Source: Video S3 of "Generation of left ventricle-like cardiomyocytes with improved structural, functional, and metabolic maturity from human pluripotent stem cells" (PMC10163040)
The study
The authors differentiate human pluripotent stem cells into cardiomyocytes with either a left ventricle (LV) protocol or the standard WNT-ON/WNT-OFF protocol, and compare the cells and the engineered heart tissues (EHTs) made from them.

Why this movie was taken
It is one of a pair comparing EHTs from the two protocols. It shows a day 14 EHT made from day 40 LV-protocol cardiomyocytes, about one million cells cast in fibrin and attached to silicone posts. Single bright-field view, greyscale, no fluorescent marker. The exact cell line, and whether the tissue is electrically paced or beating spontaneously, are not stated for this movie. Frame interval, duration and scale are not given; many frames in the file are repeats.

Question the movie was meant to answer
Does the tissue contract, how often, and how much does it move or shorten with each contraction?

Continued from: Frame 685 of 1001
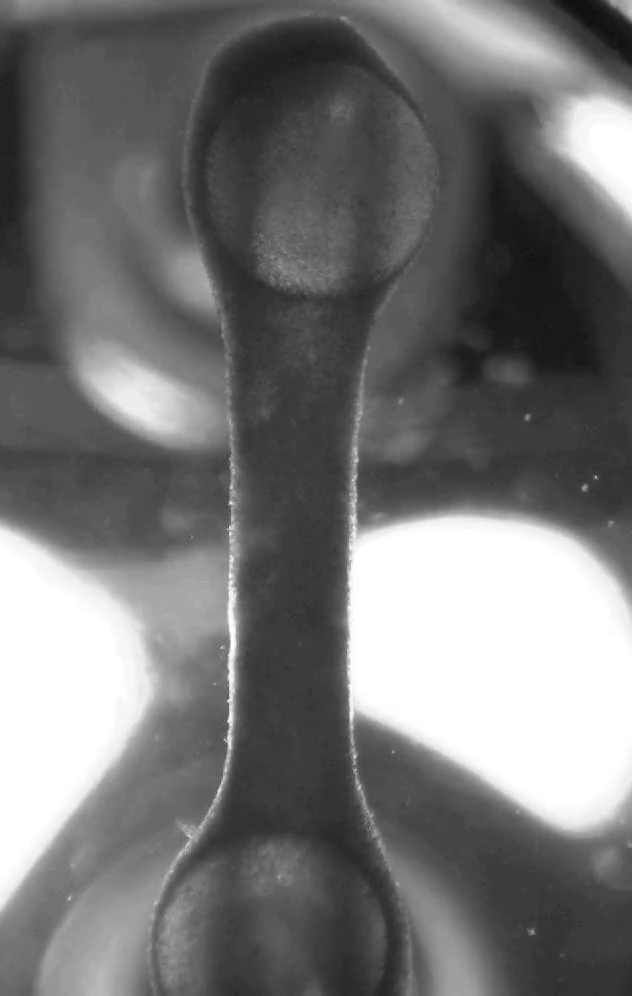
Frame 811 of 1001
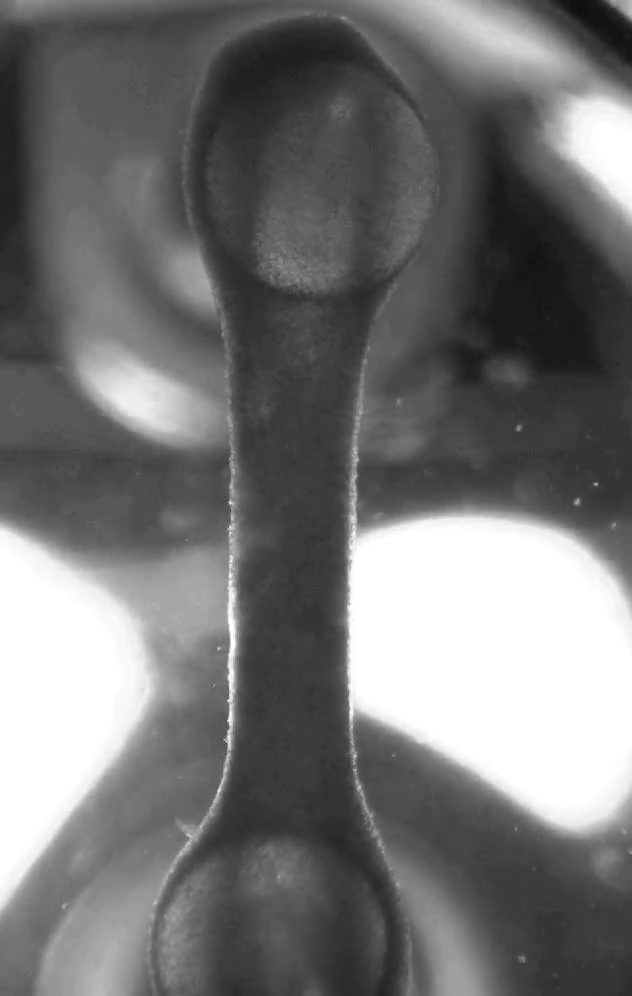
The cardiomyocytes are still in diastole, and the strip shows no second beat. Both post loops, the shaft and the tag keep their resting positions, and the remaining drift in post spacing is only about 0.1%, while particles in the medium move on.

The pause is now more than twice as long as the twitch, and the gap from the first onset exceeds three twitch durations. That sets only a minimum beat interval.

The steady length shows passive and any resting tension still balanced by the posts, without contracture. Calcium is probably held low and the membrane near its resting potential. A strong inward-rectifier potassium current, typical of mature ventricular cells, would suppress spontaneous firing; stem-cell-derived cardiomyocytes often lack it, and supplying it artificially makes them quiescent (PMC10751953). Whether these cells have it is not shown, and a slow pacing pulse would give the same stillness.

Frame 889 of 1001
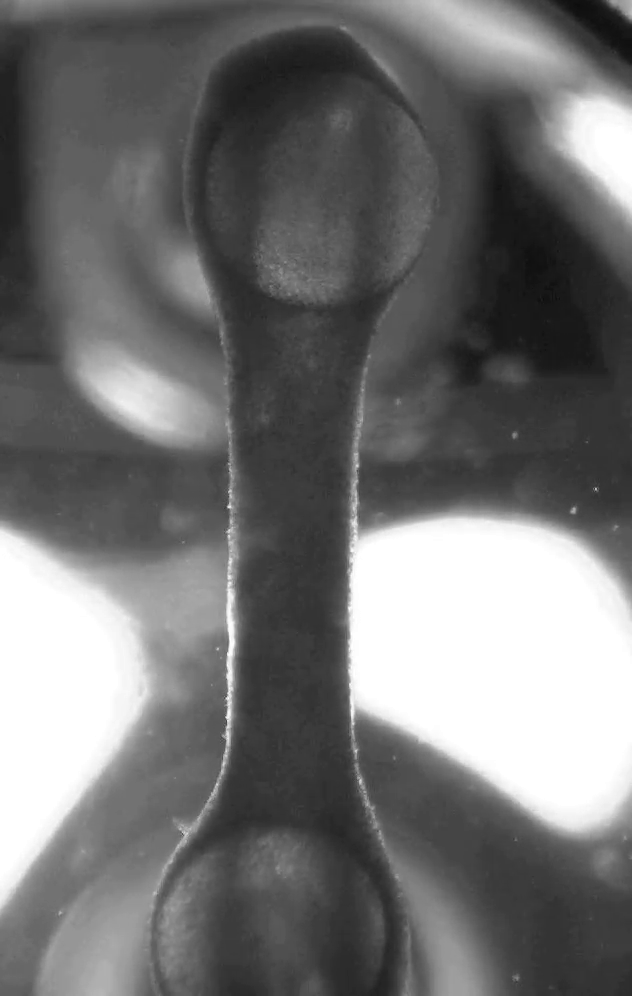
The cardiomyocytes have begun a second contraction. The strip stays at resting length until about frame 882, when both post loops move inward while the fixed surroundings stay still. The posts are already about 2.5% closer, so calcium has probably risen again and crossbridges are in the early part of force development, well short of the first peak of roughly 10%.

The tissue can therefore be reactivated after full relaxation, and the long stillness was a true diastolic pause. The two onsets lie about 542 frames apart, some four times the twitch's own length, although the unknown frame interval prevents conversion to a beat rate. The strip starts this beat from the same length as the first, to within about 0.02% of the post spacing.

The faint lengthening at the start of the movie follows the slow tail after the first twitch closely if shifted by about one such interval. An unseen beat roughly one interval before the first is therefore probable, which hints at a regular rhythm. Neither this nor a single measured interval separates slow spontaneous firing from pacing. Whether this beat matches the first awaits its peak.

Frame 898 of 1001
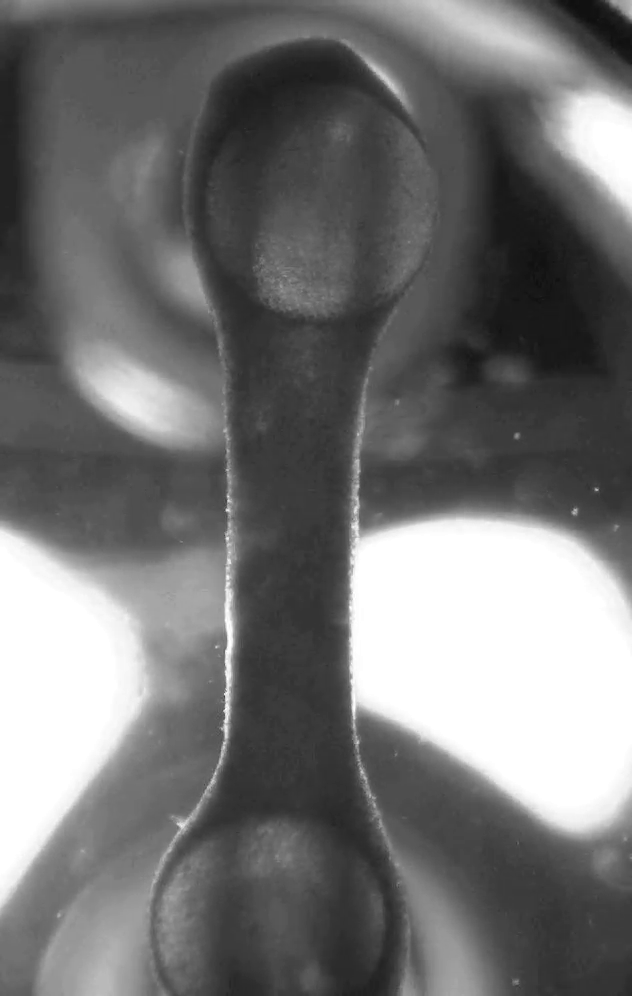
The cardiomyocytes continue the rising phase of the second contraction, with crossbridge force still overcoming the bending posts. Both post loops move inward at each step, bringing the posts about 4% closer and total shortening to roughly 6% of resting spacing. No plateau or reversal appears, so this beat has passed half of the first peak (about 10%) but not reached its own. Calcium has probably remained high enough to keep recruiting myosin.

At the same delay after onset, the first beat had the same shortening to within about 0.2% of post spacing and the same speed. The resemblance suggests similar calcium release and contractile recruitment after the long rest, but not yet equal peak force. The tissue tag again begins to trail outward as its loop advances, as fluid drag would produce.

Both ends advance together and the shaft neither pinches nor bulges. That fits coupled activation along the strip. Trigger and regularity remain unresolved.

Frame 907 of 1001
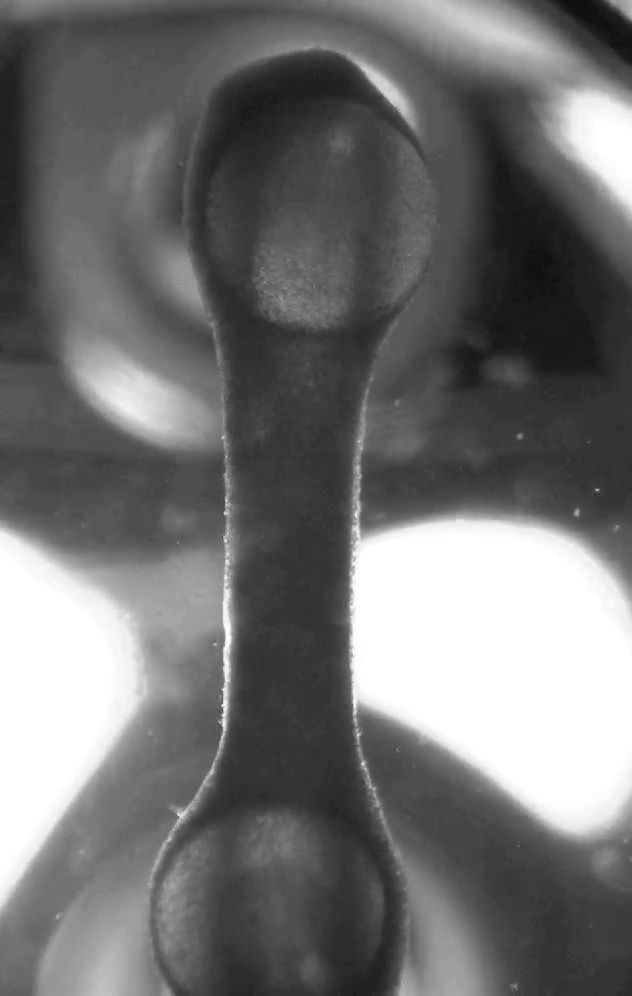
The cardiomyocytes are still shortening the strip, but the second contraction is now slowing toward its peak. Both post loops move inward without reversing and bring the posts about 2.5% closer, for a total of roughly 8.6% of resting spacing. Most of this comes early and the later steps are smaller, so myosin force is probably approaching balance with the increasingly bent posts, perhaps while SERCA begins to lower calcium.

The first beat followed the same curve at the same delays after onset, so the two contractions match in course as well as size so far. That suggests similar calcium release and crossbridge recruitment after the long rest, although the peaks are not yet comparable.

As in the first beat, the inner face of the upper post moves about 15% further than the lower one all through the rise. A lead that is constant rather than fading, and that repeats, points to the anchors, for instance slightly different post compliance or tilt, rather than to earlier activation at one end; one strip in series should in any case pull almost equally on both posts.

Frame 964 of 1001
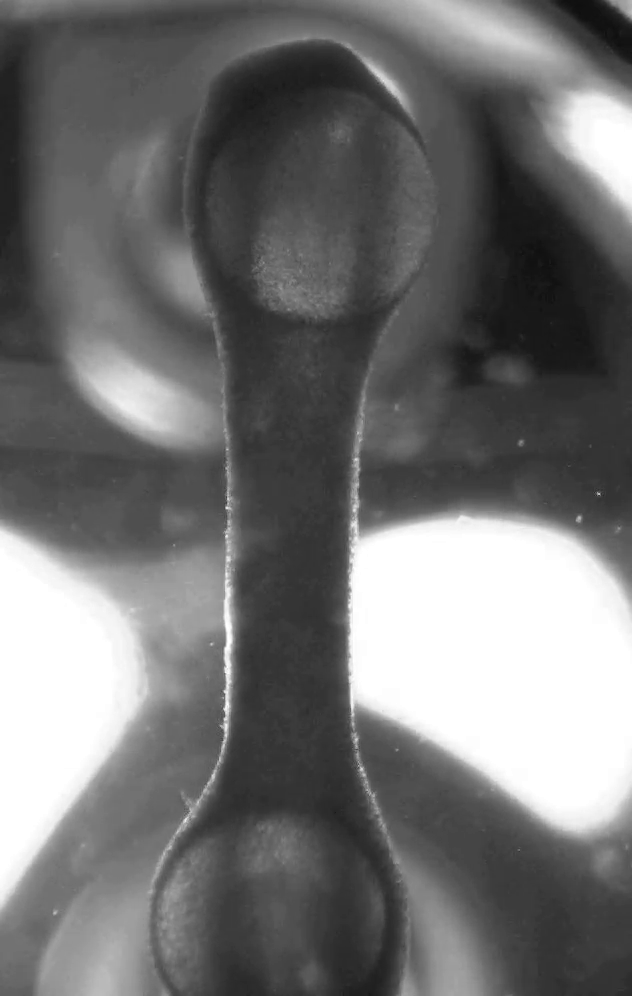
The cardiomyocytes reach the peak of their second contraction and begin to relax. Both post loops first move slightly further inward, adding about 1.4% and peaking near frame 920 with the posts about 10% closer than at rest. They hold there briefly, then retreat outward slowly and steadily, undoing about a third of the shortening so far. The tissue tag swings from trailing outward to pointing inward as its loop reverses, as it did in the first beat.

The two peaks are the same within measurement error, so calcium release and myosin recruitment were probably similar in both beats, and the sarcoplasmic reticulum had probably reloaded during the long rest. SERCA and the sodium–calcium exchanger are now probably lowering calcium, so crossbridges detach and the bent posts stretch the strip.

Relaxation starts at the same delay as before, about 40 frames after onset, and again opens with a slow, nearly constant phase. Both ends retreat together with no local bulge, which supports coordinated, repeatable twitches. Matching size does not reveal the trigger, and one interval still cannot establish regularity.

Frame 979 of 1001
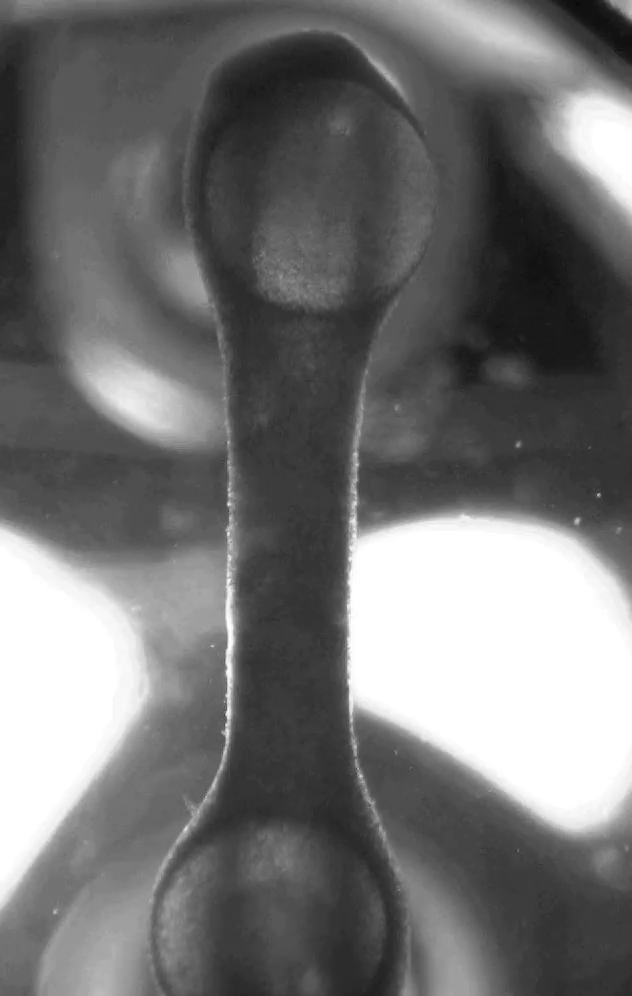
The cardiomyocytes relax faster now, and the bent posts are stretching the strip back toward its resting length. Both post loops move outward without reversing and part by a further 2.5%, so roughly 4% of the shortening remains. The retreat speeds up through the interval, about doubling its rate, which repeats the switch from slow to fast relaxation seen in the first beat. Calcium has probably fallen well below its peak, and crossbridges are detaching faster than new ones form, so the posts' recoil exceeds the remaining active tension.

The first beat passed through the same lengths at the same delays after onset, to within about a frame. That suggests similar calcium removal and crossbridge detachment in both beats.

The two ends retreat almost equally, and the shaft narrows along its length without a local bulge, as expected if the cells relax together. Full recovery from this beat has not yet been seen.

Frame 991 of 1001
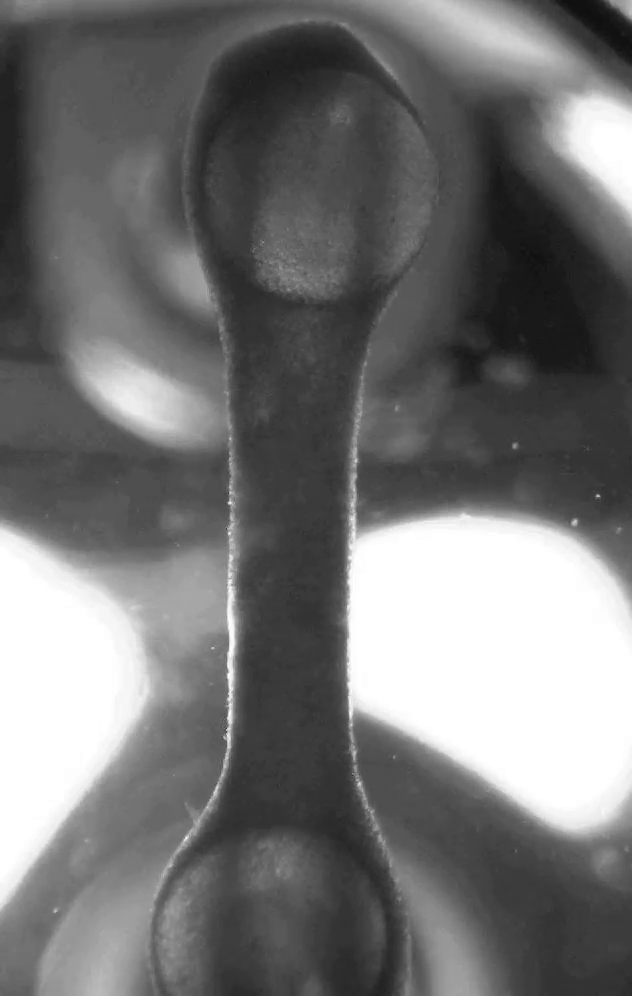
The cardiomyocytes are in the later part of their second relaxation, with the posts still stretching the strip toward resting length. Both post loops move outward without reversing, parting by a further 2.4%, so only about 1.6% of the shortening remains. The retreat passes its fastest point early in the interval and then slows. The tissue tag still points inward, as expected while its loop retreats through the medium.

Calcium has probably fallen close to its diastolic level. The straightening posts pull less strongly, and the remaining attached crossbridges and the tissue's viscosity are then the likely brakes on post recoil. The first beat had a similar shortfall at the same delay after onset, so calcium removal and crossbridge detachment probably ran at similar rates in both.

No new activation interrupts the return, and the shaft lengthens without a local bulge. The strip has not yet settled.

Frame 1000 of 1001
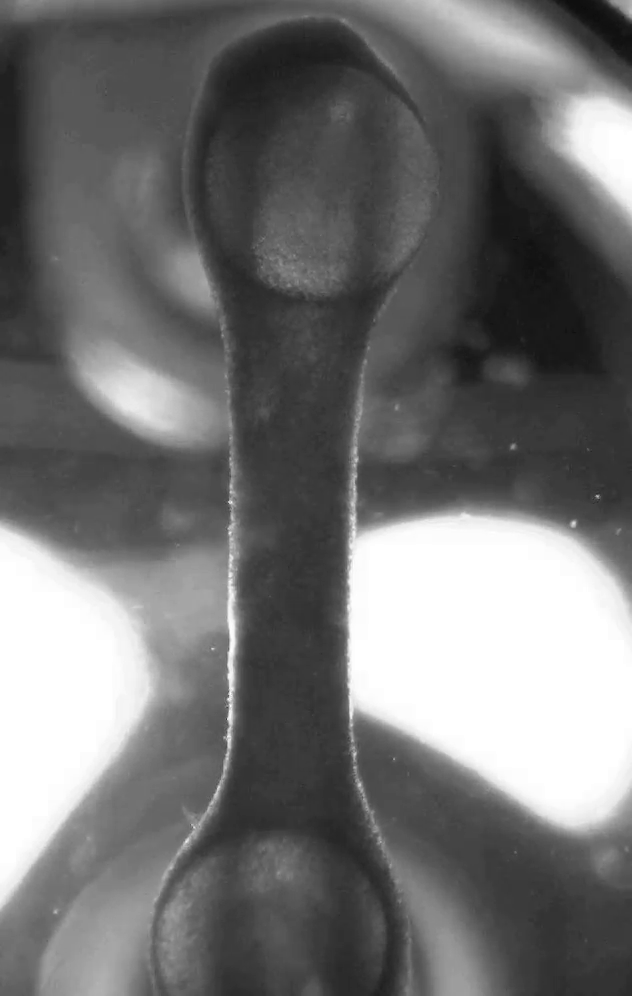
The cardiomyocytes have nearly finished relaxing from the second contraction, but the recording stops before the strip settles. Both post loops move slightly further outward, parting by about 0.8% of their resting spacing, and a similar amount of the shortening remains. The retreat keeps slowing. As in the first beat, the straightening posts pull less strongly while the last crossbridges detach, with calcium probably near its diastolic level.

The movie therefore answers its question in part: the tissue contracts as a coordinated unit, twice, each time bringing the posts roughly 10% closer and shortening the free strip between them by about 14%, with onsets about 542 frames apart and a long rest between. The first beat recovered almost fully; the second follows its course almost exactly but is cut off. Without a frame interval the beat rate is unknown, and one interval can show neither regularity nor whether pacing drove it. Calcium handling and LV identity remain inferences, not observations.

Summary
Cardiomyocytes packed in a remodelled fibrin strip pull on two elastic silicone posts. In such tissues, electrical activation raises calcium, myosin shortens the strip, and the bent posts stretch it back as calcium falls; the movie shows only the mechanical part. Only frame numbers are available for timing.

The strip rests from frame 1 until about frame 340, then contracts. The posts are about 5% of their centre-to-centre spacing closer at frame 352 and 8% at 361, peaking near 10% at about frame 380. Relaxation is slow and steady at first, speeds up at about 425–440, and is nearly complete by 469 (0.5% left); a faint tail of re-lengthening runs on beyond 559 (0.2% left). No aftercontraction appears before about 882. A second contraction reaches 6% at 898 and 8.6% at 907, and peaks near 10% at about 920. It relaxes until the recording ends at 1000, with just under 1% remaining. Both ends move inward and outward together; the shaft shortens evenly and thickens by over a tenth, without local bulging, tearing or slipping, which fits coupled cells acting as one muscle.

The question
The movie answers this partly. It clearly shows that the tissue contracts: compare rest at frames 325 and 811 with shortening at 361 and 907. It contracts twice, each time bringing the post centres about 10% closer, which is about 14% shortening of the free strip between the posts; neither figure is sarcomere shortening. How often is not answered: the onsets lie about 542 frames apart, but the frame interval is unknown. One interval cannot show regularity or distinguish pacing from spontaneous firing. Absolute movement and force need a scale and the post stiffness. In a companion movie, by file order the standard-protocol tissue, the posts come about 5% closer about every 117 frames over 17 beats. One tissue each, with unknown timing and pacing, cannot compare the protocols.

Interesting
1. The two twitches are nearly identical after a long rest: their peaks agree, and at matched delays after onset they differ by no more than about 0.2% of post spacing. Calcium stores may reload fully between beats. The match is well supported, the cause is a guess. Test it with calcium imaging and force at varied pacing intervals, with and without SERCA or ryanodine receptor block.

2. Relaxation has two phases in both beats, slow and nearly constant, then about twice as fast. It takes nearly twice as long as shortening. Isolated heart myofibrils also relax slowly and then quickly, as crossbridges detach and sarcomeres then give way (PMC7932984). Here a late fall in calcium, crossbridge detachment or the recoil of the posts could each produce it. The shape is well supported, its cause is not. Simultaneous calcium and force recordings, a SERCA inhibitor, and passive stretch-release with myosin blocked would help, using true frame times.

3. The strip lengthens by about 0.2% during the opening rest, and this creep matches the tail after the first twitch if shifted by about 550 frames, close to the measured interval. An unseen beat about one interval earlier is probable, which hints at regular beating. Confidence is modest, because the creep is tiny. A longer recording, with the pacing state noted, would settle it.

